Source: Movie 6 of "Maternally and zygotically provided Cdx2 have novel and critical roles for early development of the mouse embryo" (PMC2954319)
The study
The authors lower Cdx2 in mouse embryos from the zygote stage, using dsRNA, siRNA or morpholinos, and follow preimplantation development in culture.

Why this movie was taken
It shows one embryo injected as a zygote with Cdx2-specific siRNA; DsRed mRNA was co-injected to check injection. Left panel: DIC view of the embryo. Right panel: 3D reconstruction, made with SIMI Biocell tracking software, of the positions of the cell centres in the same embryo. The spheres are software marks, not fluorescence: red means a live cell, white a cell that has just died or is about to die. Methods for the filming in general: from the 2-cell stage, about 72 h, every 15 min, 15 focal planes per time point. No clock or scale bar is visible in the supplied frames, and one movie frame per time point is likely but not stated.

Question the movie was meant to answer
How do the cells of an embryo given Cdx2 siRNA divide, change shape and arrange themselves over time?

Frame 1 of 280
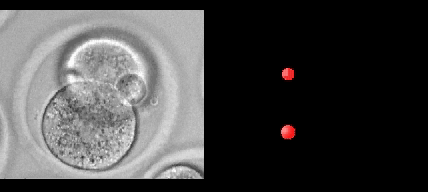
This is a mouse embryo at the two-cell stage: two large, rounded blastomeres share the zona pellucida, the glycoprotein shell that holds them together before they adhere tightly. The much smaller cell in the cleft between them is most likely a polar body, a by-product of meiosis, and the tracking gives it no sphere. Both blastomeres are marked as live and neither is cleaving. The upper one looks blurred because it lies at a different depth, so its apparent size and texture say little about its health.

In normal embryos, cleavage partitions the egg's cytoplasm into smaller cells without growth. Around the 8-cell stage the cells flatten together through E-cadherin and polarise. Later divisions place some cells inside, toward the inner cell mass, while polar outer cells become trophectoderm, the epithelium that pumps fluid to form the blastocoel. Cdx2 accumulates in those outer cells and supports trophectoderm identity.

Here the siRNA, injected at the zygote stage, should degrade Cdx2 mRNA from before this point, including any maternal transcripts. The movie therefore tests whether cleavage, compaction, cavity formation and cell survival depend on Cdx2, and when. At this stage the embryo shows no visible defect, but the frame does not report how far Cdx2 has fallen.

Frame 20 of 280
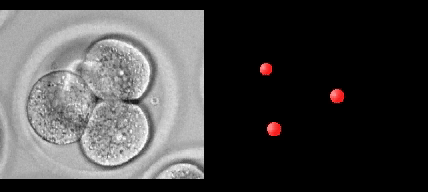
Both blastomeres have probably completed second cleavage, bringing the embryo to four cells. The upper blastomere divides first: its two daughters lie apart while its sister is still large and undivided. Soon afterwards no cell of that original size remains, only three similar, smaller cells, so the sister has most likely cleaved too, with the fourth cell hidden at another depth. The tracking has just reached three live spheres and lags behind the first division seen in DIC, so it is an unreliable clock here.

Slight asynchrony between sister blastomeres is normal in mouse. The cells then repack, probably as rounded mitotic daughters settle into new contacts within the zona. They remain convex with clefts between them, as expected before compaction.

In mouse, this division normally depends on zygotic genome activation during the two-cell stage. Passing it suggests that the embryo's transcription and cell-cycle machinery work despite the siRNA, although residual Cdx2 is unknown.

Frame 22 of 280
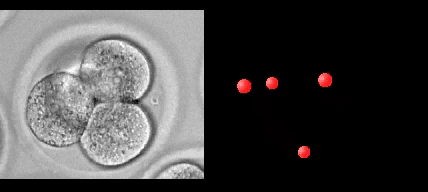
The embryo is at the four-cell stage: the tracking now marks four live cells, which supports the earlier inference that both blastomeres had divided and that the fourth cell lies out of view in DIC. The third sphere appears at frame 18 and the fourth at frame 21. This gap matches the one in DIC, where the upper blastomere furrows at frame 9 and the lower one has divided by frame 12. The tracking therefore lags by about nine frames but keeps the order and spacing of the two sister divisions. The three-cell stage lasts well under an hour if each distinct frame is one 15-min time point, close to the median of about 1 h reported for fertilized mouse embryos (PMC3329427).

The blastomeres themselves barely change. The three in view keep their places, their rounded outlines and the clefts between them, and none is cleaving, as expected of early interphase before compaction. The spheres shift far more than these cells do, so the shift is more likely a delayed record of the earlier repacking, or a tracking effect, than new cell movement. Their differing sizes may reflect depth, which would fit a roughly tetrahedral packing, common in mouse four-cell embryos.

Two rounds of cleavage without marked cell death show no early requirement for Cdx2 here, though residual protein could mask one.

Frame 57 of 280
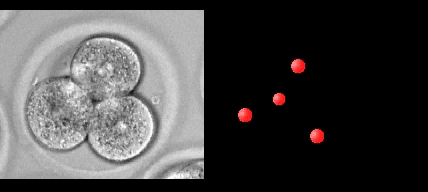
The embryo stays in four-cell interphase, with no cleavage in nearly 8 h here and about 10 h after second cleavage. The movie repeats roughly one DIC frame in nine, so these hours count only distinct frames, at 15 min each. That is within the usual length of this cell cycle in mouse, so it is not evidence of arrest. Round bodies inside the blastomeres, probably nuclei or nucleoli, come in and out of focus, consistent with interphase.

The blastomeres slowly repack: the upper cell slides toward the left one, and the lower cell shifts outward and becomes rounder, narrowing its flat contact with the upper cell. Weak adhesion and cortical tension could let them roll this way inside the zona. Their convex outlines and open clefts show no compaction, as expected this early.

Most sphere movement comes early, then the spheres settle into the DIC layout, supporting a tracking lag. The fourth sphere lies between the other three, so its cell probably sits at another depth, supporting tetrahedral packing. All four remain marked live.

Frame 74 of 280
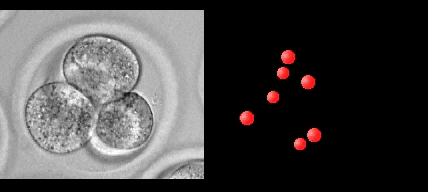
The embryo starts its third cleavage after a long four-cell interphase. DIC shows about 14 h since the second cleavage (15 min per distinct frame), long but not enough to claim a delay without a control. The tracking steps from four to seven live cells at once, at frame 73, so it treats three blastomeres as dividing together. This suggests that their cell cycles remain closely matched despite the siRNA.

DIC confirms only one of these divisions so far. The lower blastomere loses its visible nuclear body, then at frame 74 a distinctly smaller cell takes its place, with a curved edge beneath it, probably its sister lying deeper. The upper blastomere has widened and shows an internal boundary but is still one large profile, so it is probably in mitosis or its daughters overlap. The hidden fourth cell has probably divided too, because four spheres now occupy the upper and central region. The tracking therefore no longer lags; it is slightly ahead of what DIC shows. The left blastomere keeps one sphere and its full size. It has rounded up and its nucleus is no longer distinct, so it may be entering mitosis, though focus could explain this.

The clefts remain open, with no compaction yet. No cell is marked as dying.

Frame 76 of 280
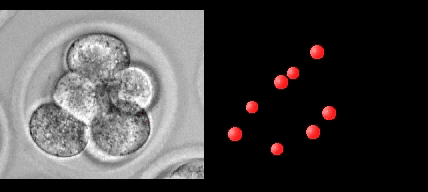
The embryo completes its third cleavage and reaches eight live cells. The left blastomere, the last of the four, is still large and whole at frame 75. By frame 76 a smaller, rounded cell lies below and another cell above, with a sharp boundary between them. This supports the earlier suspicion that it was entering mitosis. The reduced diameter of the lower cell fits cleavage halving the volume without growth.

The upper blastomere is visibly divided by frame 75: its place is taken by a smaller cell, and another emerges beside the lower right cell. Spindle elongation, cytokinesis and relaxation of rounded daughters probably drive this repacking.

All the divisions that DIC shows fall within about 45 min (15 min per distinct frame). The median five- to seven-cell stage in fertilized mouse embryos is 1.7 h (PMC3329427), so timing here is tightly matched. The eighth sphere appears at frame 75, before DIC shows the left cell divided, so the tracking offset is not a constant lag.

Cells remain convex and uncompacted, as expected just after division. In normal embryos, Cdx2 protein becomes detectable from about this stage, so its loss may matter more from here.

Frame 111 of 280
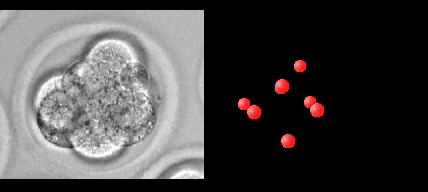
The eight-cell embryo appears to begin compacting. Its blastomeres repack quickly until about frame 82, probably as they relax after cleavage, then largely hold their places. From about frame 99 the clefts fill in, and by frame 111 the central boundaries are hard to trace and the upper cell has drawn in toward the others. The tracked centres also gather inward, although some of the pairing reflects overlap in projection. Overlapping focal depths can blur boundaries too, but the drawing together of the cells supports real adhesion.

In normal embryos, E-cadherin contacts and actomyosin tension at the free cell surfaces drive this flattening. Here the outer surfaces still bulge, so compaction is incomplete.

The seven visible spheres do not mean a cell was lost: two central spheres progressively overlap, separate slightly at frame 105, then overlap again. No cleavage or marked death occurs in nearly 8 h (15 min per distinct frame), compatible with a normal eight-cell interphase. Compaction can therefore at least start after Cdx2 siRNA, though residual protein is unknown.

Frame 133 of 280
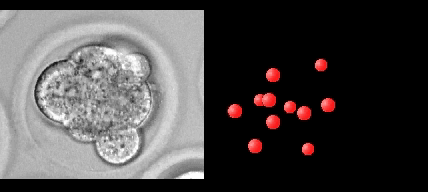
The embryo enters its fourth cleavage, going from eight cells to 11 tracked live cells. In DIC the first clear division follows about 11 h of eight-cell interphase (15 min per distinct frame), unremarkable for mouse. The embryo is at its most compact around frames 118 to 120. At frame 121 the lower blastomere bulges out as a large sphere, probably mitotic rounding as its cortex stiffens and its contacts loosen. By frame 124 a clearly smaller round cell replaces it, with about four fifths of its diameter, as expected when a cell halves its volume. A second cell edge emerges beside it, probably the sister. In normal embryos too, mitotic blastomeres round up and bulge out of the compacted mass at this transition (PMC2781390).

The other cells draw together, with the upper cell pulled into a smoother mass, so compaction has advanced, though unevenly. The abrupt change between frames 120 and 122 could also include embryo rotation.

The tracking shows nine cells by frame 115, ten by 128 and 11 by 133, a wider spread than third cleavage. Some asynchrony is normal, so this is not yet a Cdx2 defect. The tracked divisions and the outward shift of the lower sphere come before DIC shows them, so the tracking now seems to lead by several frames. Central spheres may represent inner cells, but projection cannot establish that. No death is marked.

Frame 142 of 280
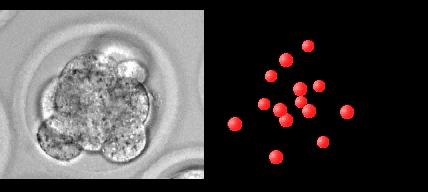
The embryo continues its fourth cleavage, going from 11 to 14 tracked live cells. If no daughter has divided again, six of the eight blastomeres have divided and two have not. The tracking adds these cells one at a time, by frames 134, 138 and 142, so this round now spans about 6 h at 15 min per distinct frame. It is much less synchronous than third cleavage, but without a control this cannot be blamed on Cdx2 loss.

The left blastomere pulls away from the mass and rounds up by frames 136 to 139, probably as mitotic cortical tension overcomes its adhesion. At frame 140 a clearly smaller cell sits there, and a new bulge appears beside it, consistent with division. It then settles against its neighbours, while the lower daughter also broadens its contact, suggesting that adhesion recovers after mitosis.

The embryo's outline stays lobed, so compaction remains uneven. Other lobes shift abruptly, perhaps partly through rotation, and the central spheres still cannot establish inner cells. No cavity or marked death is visible.

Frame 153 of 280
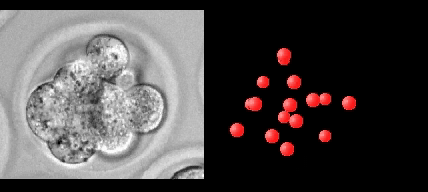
The embryo reaches 16 tracked live cells, so the eight-cell generation has probably all divided, while its outline loosens as cells round up and cleave. The 15th sphere appears by frame 144 and the 16th by 146. In the tracking, fourth cleavage spans about 7 h (15 min per distinct frame), a loose but not necessarily abnormal round.

DIC shows two probable divisions here. The right-hand cell rounds into a broad bulge by frame 145. From frame 146 a smaller, oval cell stands out on a narrow contact, and a pale cell with a sharp edge becomes visible between it and the mass, probably the sister. The protruding cell then stays round for over an hour, as a new daughter often does before it respreads. The upper cell rounds up and stays large until frame 152. At frame 153 a smaller round cell stands beside a flatter neighbour, which is probably another cleavage. The tracking adds no sphere at that point, so it probably recorded this division earlier.

The embryo's partial compaction is therefore loosened, and mitosis explains much of this, because rounding stiffens the cortex and reduces contacts. Weak adhesion could add to it: embryos with earlier Cdx2 depletion might have altered polarity or contacts, but there is no control here. No cavity or marked death is visible.

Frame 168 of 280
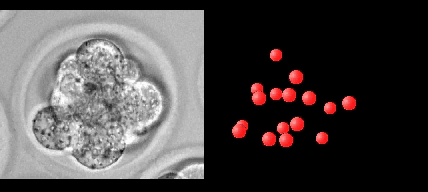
The embryo repacks and partly recompacts as its last blastomeres appear to finish dividing. The right-hand cell, which had been rounded on a narrow contact, broadens against its neighbours from frame 155. The upper protruding cell sinks into the mass by about frame 161, as central boundaries become harder to trace. The loosening was thus partly reversible, as expected when daughters respread after mitosis. Renewed cadherin adhesion and cortical tension probably draw the cells together, although overlapping depths exaggerate the merging.

The lower left cell behaves like the earlier dividing ones. It rounds up and protrudes as a large cell until frame 159. At frame 160 a smaller round cell takes its place, with about four fifths of its diameter, and a pale new lobe appears between it and the upper cells. This is probably one more fourth-round cleavage. The tracking stays at 16 spheres, so it either recorded this division earlier or missed it. In DIC the round therefore runs from about frame 124 to 160, roughly 8 h (15 min per distinct frame). The smaller cell stays attached by a limited contact, so recompaction is uneven.

One tracked cell moves steadily from the top toward the central row, while another moves outward to the lower left. The first could be entering the interior, but projection cannot show whether it is enclosed. No cavity or marked death appears.

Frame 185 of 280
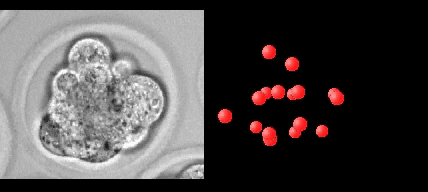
The embryo stays at 16 tracked live cells and keeps remodelling its contacts: adhesion strengthens on one side while it is lost on another. The lower left cell, which stood out on a limited contact, draws in by about frame 174 and its notch with the lower cell fills, giving a broad, continuous edge. Meanwhile the upper cell, which had sunk into the mass, re-emerges as a dome and by frame 185 sits round on a narrow neck. It protrudes for over 2 h without dividing (15 min per distinct frame), so cortical tension outweighing adhesion is more likely than mitosis. Two small rounded bodies flank it. The one toward the upper right is probably the polar body. The one on the left is much smaller than a blastomere, so a fragment or a very small cell is likely.

Recompaction is therefore local and unstable, which probably works against a sealed outer epithelium. Ring-like structures in the right-hand region could be vacuoles or nuclei; no blastocoel is visible. The last tracked division was about 8.5 h ago and the last probable one in DIC about 5.5 h ago, so most cells are still within a normal interphase, and neither delay nor failed cavitation can be claimed yet. None is marked as dying.

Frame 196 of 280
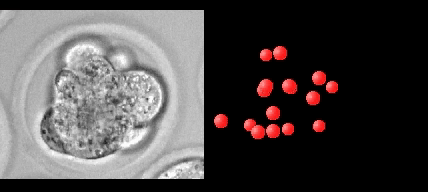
The embryo has probably begun its fifth cleavage, but late. The tracking holds 16 live cells until about frame 193. At frame 194 a central sphere gives way to two, making 17; the 16 distinguishable at frame 196 probably reflect overlap. DIC shows no clear cleavage there, so this cell probably divided out of focus.

Six sixteen-cell-stage daughters were already tracked by frame 133. If only one division has occurred, at least five have not divided for about 14 h (15 min per distinct frame), somewhat longer than the usual 10 to 12 h. However, the tracking then ran ahead of DIC, and the last daughters seen to form in DIC are only about 8 h old, so the delay is suggestive rather than firm. Cdx2 depletion could slow the cycle, but so could injection or imaging stress.

Adhesion stays patchy: the upper dome spreads lower and wider, partly through defocus, while the notch below the right-hand cell deepens. The ring-like structures in that cell fade from view, so they were not an expanding blastocoel. The embryo is about 44 h into filming, and it had cleaved to four cells soon after the start, so a normal embryo would be near the onset of cavitation; this one shows no cavity or marked death.

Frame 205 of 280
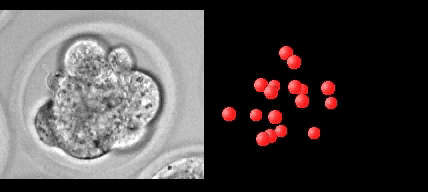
The embryo remodels its contacts while its cell cycles barely advance. Seventeen live cells can be told apart again from about frame 202. One central cell emerges from behind its neighbours, so this supports the count of 17 at frame 194 rather than showing a new division. If so, at least five sixteen-cell-stage daughters have gone about 16 h by the tracking (15 min per distinct frame) without dividing, strengthening the case for slowed cycling, though not its cause.

The right-hand cell broadens against the mass and the notch beneath it largely fills, suggesting renewed adhesion. On the opposite side, the small left body bulges out by frame 199, then looks paler and smaller at frame 205 as it passes through focus. It is only about half a blastomere's diameter or less, so it is probably a fragment or a very small cell rather than a full blastomere; no cell is marked as dying. The lower left cell also protrudes further.

The tracked centres mostly turn together, more like embryo rotation or tracking adjustment than cell migration. Small rings reappear in the right-hand cell, but no blastocoel has formed.

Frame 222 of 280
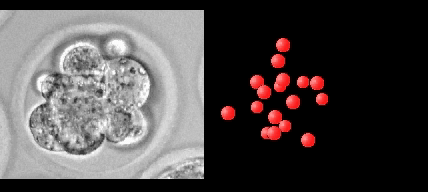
The embryo loses compaction again, and its cell cycles remain stalled. Until about frame 216 the right side keeps a broad, nearly continuous edge. By frame 219 the lower right cell bulges out, and by frame 222 a deep notch separates it from the upper right cell, while a sharp boundary appears between the latter and the central mass, which a turn through focus could also produce. The tracked centre at the lower right also moves outward, so focus or rotation alone is unlikely to explain the bulge. The adhesion regained earlier was therefore temporary, probably because cortical tension again outweighs cell contacts.

The lower right bulge shows two overlapping profiles, but tracking stays at 17 live cells, so hidden neighbours are likelier than a division. At least five sixteen-cell-stage daughters have now gone about 20 h by the tracking (15 min per distinct frame) without dividing. Even the last cleavage suggested by DIC was almost 14 h ago, so slowed or stalled cycling no longer rests on the tracking alone.

The small left body looks smooth and round from frame 208. No death is marked and no blastocoel is visible; such unstable contacts would hinder a sealed trophectoderm, although Cdx2 loss is not proven as the cause.

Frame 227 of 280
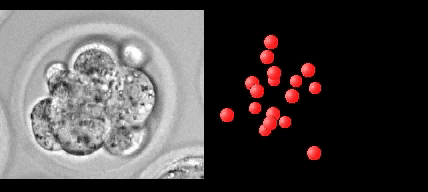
The embryo holds at 17 live cells and mostly turns inside the zona instead of remodelling. By about frame 224 the upper dome, the bright rounded body beside it (probably the polar body) and the upper right cell have shifted the same way around the mass, while the small left body rises, and afterwards they nearly hold their places. Loosely attached embryos can roll like this in the fluid of the perivitelline space. Most tracked centres in the upper and right regions turn the opposite way, so they do not record this rotation cell by cell.

The lower right cell remains a separate bulge, and its tracked centre moves further from the others, so adhesion there has not recovered. The sharp boundary beside the upper right cell fades by frame 223, which fits a turn through focus rather than lost adhesion.

At least five sixteen-cell-stage daughters have now gone about 21 h by the tracking without dividing (15 min per distinct frame), yet none is marked as dying. The cells thus appear slowed or arrested rather than lost so far, and no blastocoel is visible.

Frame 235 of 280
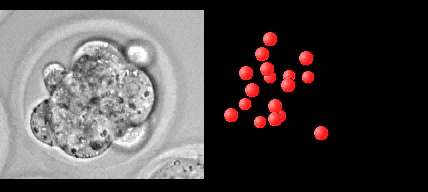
The embryo draws part of its surface back together without dividing, so its patchy cycle of gaining and losing adhesion continues. The upper dome, still outlined as a separate granular cell until about frame 231, loses its inner boundary by frame 234, and its outer edge runs more smoothly into the upper right cell. The lower right bulge retreats behind its neighbours from about frame 231, leaving a blurred crescent. Renewed contact spreading could explain both, but the dark inclusions that sharpen in the lower cell suggest that a tilt through focus contributes. The tracked centres also shift together between frames 232 and 234, and the lower right one stays isolated, so readhesion there is unproven.

The small left body remains round on a narrow contact. A faint ring in the upper right cell is probably its nucleus, which would fit interphase. All 17 tracked cells remain live, yet at least five sixteen-cell-stage daughters have now gone about 23 h by the tracking without dividing (15 min per distinct frame). No blastocoel is visible.

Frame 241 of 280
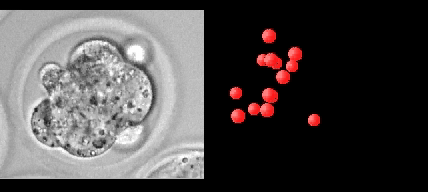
The embryo loses its first tracked cell: one on the left-central side of the mass is marked as dying at frame 237, and its sphere is gone by frame 238, reducing the live count from 17 to 16. My description of the cells as slowed or arrested rather than lost therefore no longer holds for all of them. DIC shows no clear shrinkage or fragmentation there, so the cell may lie deep, and its mode of death is unknown. Apoptosis is plausible after prolonged stalling. In other work, embryos lacking both maternal and zygotic Cdx2 lose cells already at the morula stage, before any cavity (PMC4319684), which resembles this embryo, but injection or imaging stress could contribute.

Sixteen spheres remain until frame 240, then only about 14 can be told apart at frame 241. The remaining centres shift and overlap, with no further death mark, so more losses cannot be claimed.

The rest of the embryo barely changes. The upper dome and small left body remain distinct, so compaction is still incomplete, and no blastocoel or clear division appears.

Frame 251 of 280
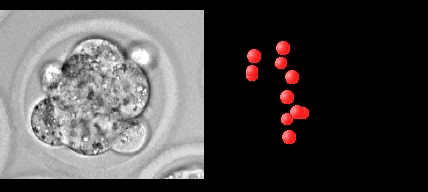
The embryo is now losing cells in quick succession instead of adding new ones. Two tracked cells, one central and one at the upper right, are marked as dying at frame 243, and a third, on the left side, at frame 249. Only 12 live spheres remain by frame 244 and 11 by frame 251. Those counts hold as the spheres shift, so the 14 I put down partly to overlap probably already included unmarked losses.

Apoptosis is plausible after such long stalling, but DIC shows no clear fragmentation. The third death mark lies on the same side as the small left body, which turns bright and compact by frame 251. That body is too small to be a whole blastomere, so it may be a fragment near the marked cell, although focus could also explain its look.

The lower right cell emerges as a round bulge, showing that adhesion there is still weak, though rotation may help expose it. The tracked centres reorient abruptly at frame 250, while DIC barely turns, so this is not cell migration. About 56 h into filming (15 min per distinct frame), no blastocoel is visible, when normal embryos usually have one. Ongoing loss makes recovery less likely, but does not prove Cdx2 depletion is the cause.

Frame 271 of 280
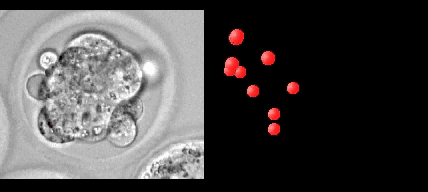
The embryo keeps losing cells without dividing or cavitating, and its outer cells now bleb or fragment. A cell on the right side is marked as dying at frame 270, and its sphere is gone at 271, the fifth marked death. At the lower right in DIC, one round bulge becomes two lobes by frame 258. A third, pale lobe swells by frame 261, and the lobes then change shape repeatedly until two overlap at frame 271. No sphere is added, so division is unlikely; blebbing or shedding of fragments fits better, though rotation may expose hidden cells. The dying cell may be one of these, but the tracking and DIC do not align well enough to tell. I attributed this bulge to weak adhesion and rotation alone, which now looks incomplete. On the left, a smooth bulge with few granules protrudes, as when membrane detaches from the actin cortex. The small bright body above it stays compact and round, consistent with a fragment or dying cell.

Adhesion persists elsewhere: the lower left cell, a round lobe at frame 251, flattens into a crescent against the mass.

Eleven live spheres are visible until about frame 264, and nine at 271. One of the two missing is the marked cell; the other may be hidden by overlap. At about 60 h (15 min per distinct frame) there is still no blastocoel. The embryo seems to be deteriorating, but Cdx2 loss is not separable from injection or imaging stress.

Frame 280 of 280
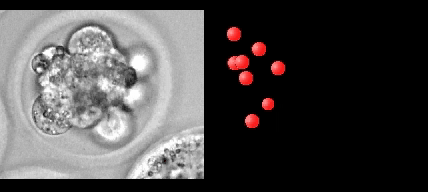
The embryo ends the movie losing cells and contact: ten spheres can be told apart at frame 275, so the nine at frame 271 included overlap. One of the ten, at the upper left, is marked as dying at that frame, the sixth marked death. Nine should then remain; eight live spheres are visible from frame 276, and one could be hidden. By then the compact body on that side has given way to a cluster of small rounded bodies, which supports apoptotic fragmentation, though the tracking cannot prove that it is the marked cell.

Adhesion weakens too. The upper cell rounds into a dome, and the lower left cell, which had flattened, bulges again by frame 273, so that recovery was brief. A tilt through focus probably contributes to this abrupt change.

At about 62 h (15 min per distinct frame), the embryo has stalled near 17 cells, then degenerated without a blastocoel. In other work, 69% of embryos lacking both maternal and zygotic Cdx2 arrested at the morula stage, with early cell death, against 14% of zygotic nulls (PMC4319684), although another study found maternal Cdx2 dispensable. This early failure therefore fits depletion of both pools, but control-siRNA and rescue embryos are needed to separate it from injection, off-target or imaging damage.

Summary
In cleavage, the embryo divides its cytoplasm without growing, while adhesion and cortical tension set how its cells pack. The movie repeats about one frame in nine, so times here count 15 min per distinct DIC frame. This embryo went from two to four cells by about 2.5 h, then to eight at about 16–17 h in a nearly synchronous round. It began compacting at about 22–25 h. Fourth cleavage was looser: about 25–32 h in the tracking, which reached 16 cells, and about 27–36 h in DIC.

The embryo then stalled: only one further division was tracked, at about 43 h. Its cells rounded out of the mass to divide and partly rejoined it, but later protruded without dividing, so compaction stayed patchy, probably because tension and adhesion were poorly balanced. From about 53 h, six cells were marked as dying and others blebbed or fragmented. By about 62 h eight live spheres remained visible and no blastocoel had formed. Without a sealed, fluid-pumping outer epithelium, cavitation is not expected, but the movie does not show which of its components failed.

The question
The movie answers partly. Division is clearest: early cleavages proceed (frames 9–76), the fourth is staggered (115–146 in the tracking, 124–160 in DIC), then cycles largely stop (17 cells from 194). Shape is also visible: compaction starts (99–120), loosens as cells round up and cleave (121–160), partly recovers (168) and fails again without mitosis (185, 222), ending in a lobed, fragmenting mass (280). Death marks appear at frames 237, 243 (two cells), 249, 270 and 275. Two more spheres vanish unmarked at 241.

Arrangement is less certain. The projected centres lag DIC early and lead it later, overlap and reorient abruptly, so inner and outer cells cannot be assigned. This embryo alone cannot show that Cdx2 loss caused any of this, and its knockdown is not measured. The study's other movies help. A rescued embryo (Movie 5, Cdx2 dsRNA plus Cdx2 mRNA) also bulges as cells divide from 8 to 16, but quickly regains a smooth outline and cavitates at about 30 cells. Other depleted embryos stop at different points without a cavity: about eight cells in Movie 4, more than 25 in Movie 2. This favours a Cdx2-specific cause with variable severity, although the rescue used dsRNA, not this siRNA.

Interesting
1. Much of the first loss of compaction coincides with mitotic rounding (121–160), which normal embryos also show (PMC2781390). What stands out is that the surface never became smooth afterwards and cells protruded again without dividing (185, 222). Unstable polarity or cadherin contacts could explain this. I am fairly sure of the shape changes, less of the cause, since rotation contributes. Imaging E-cadherin, phospho-myosin and Par proteins in control, knockdown and siRNA-resistant Cdx2 rescue embryos would test it.

2. Most cells stalled for many hours before the first marked death, suggesting that slowed cycling precedes death. I am moderately sure of the order, but not that one causes the other. Embryos lacking maternal and zygotic Cdx2 also arrest and lose cells as morulae (PMC4319684). A cell-cycle reporter with a live caspase sensor, plus a caspase inhibitor, could separate the two.

3. A neighbouring embryo, only partly in view, seems by frame 280 to fill its zona with a broad, smooth surface. If it has expanded into a blastocyst, culture conditions alone would be a weaker explanation. I am unsure: its treatment is unknown and it has shifted further into view. Wider-field filming of identified control and knockdown embryos together would test this.

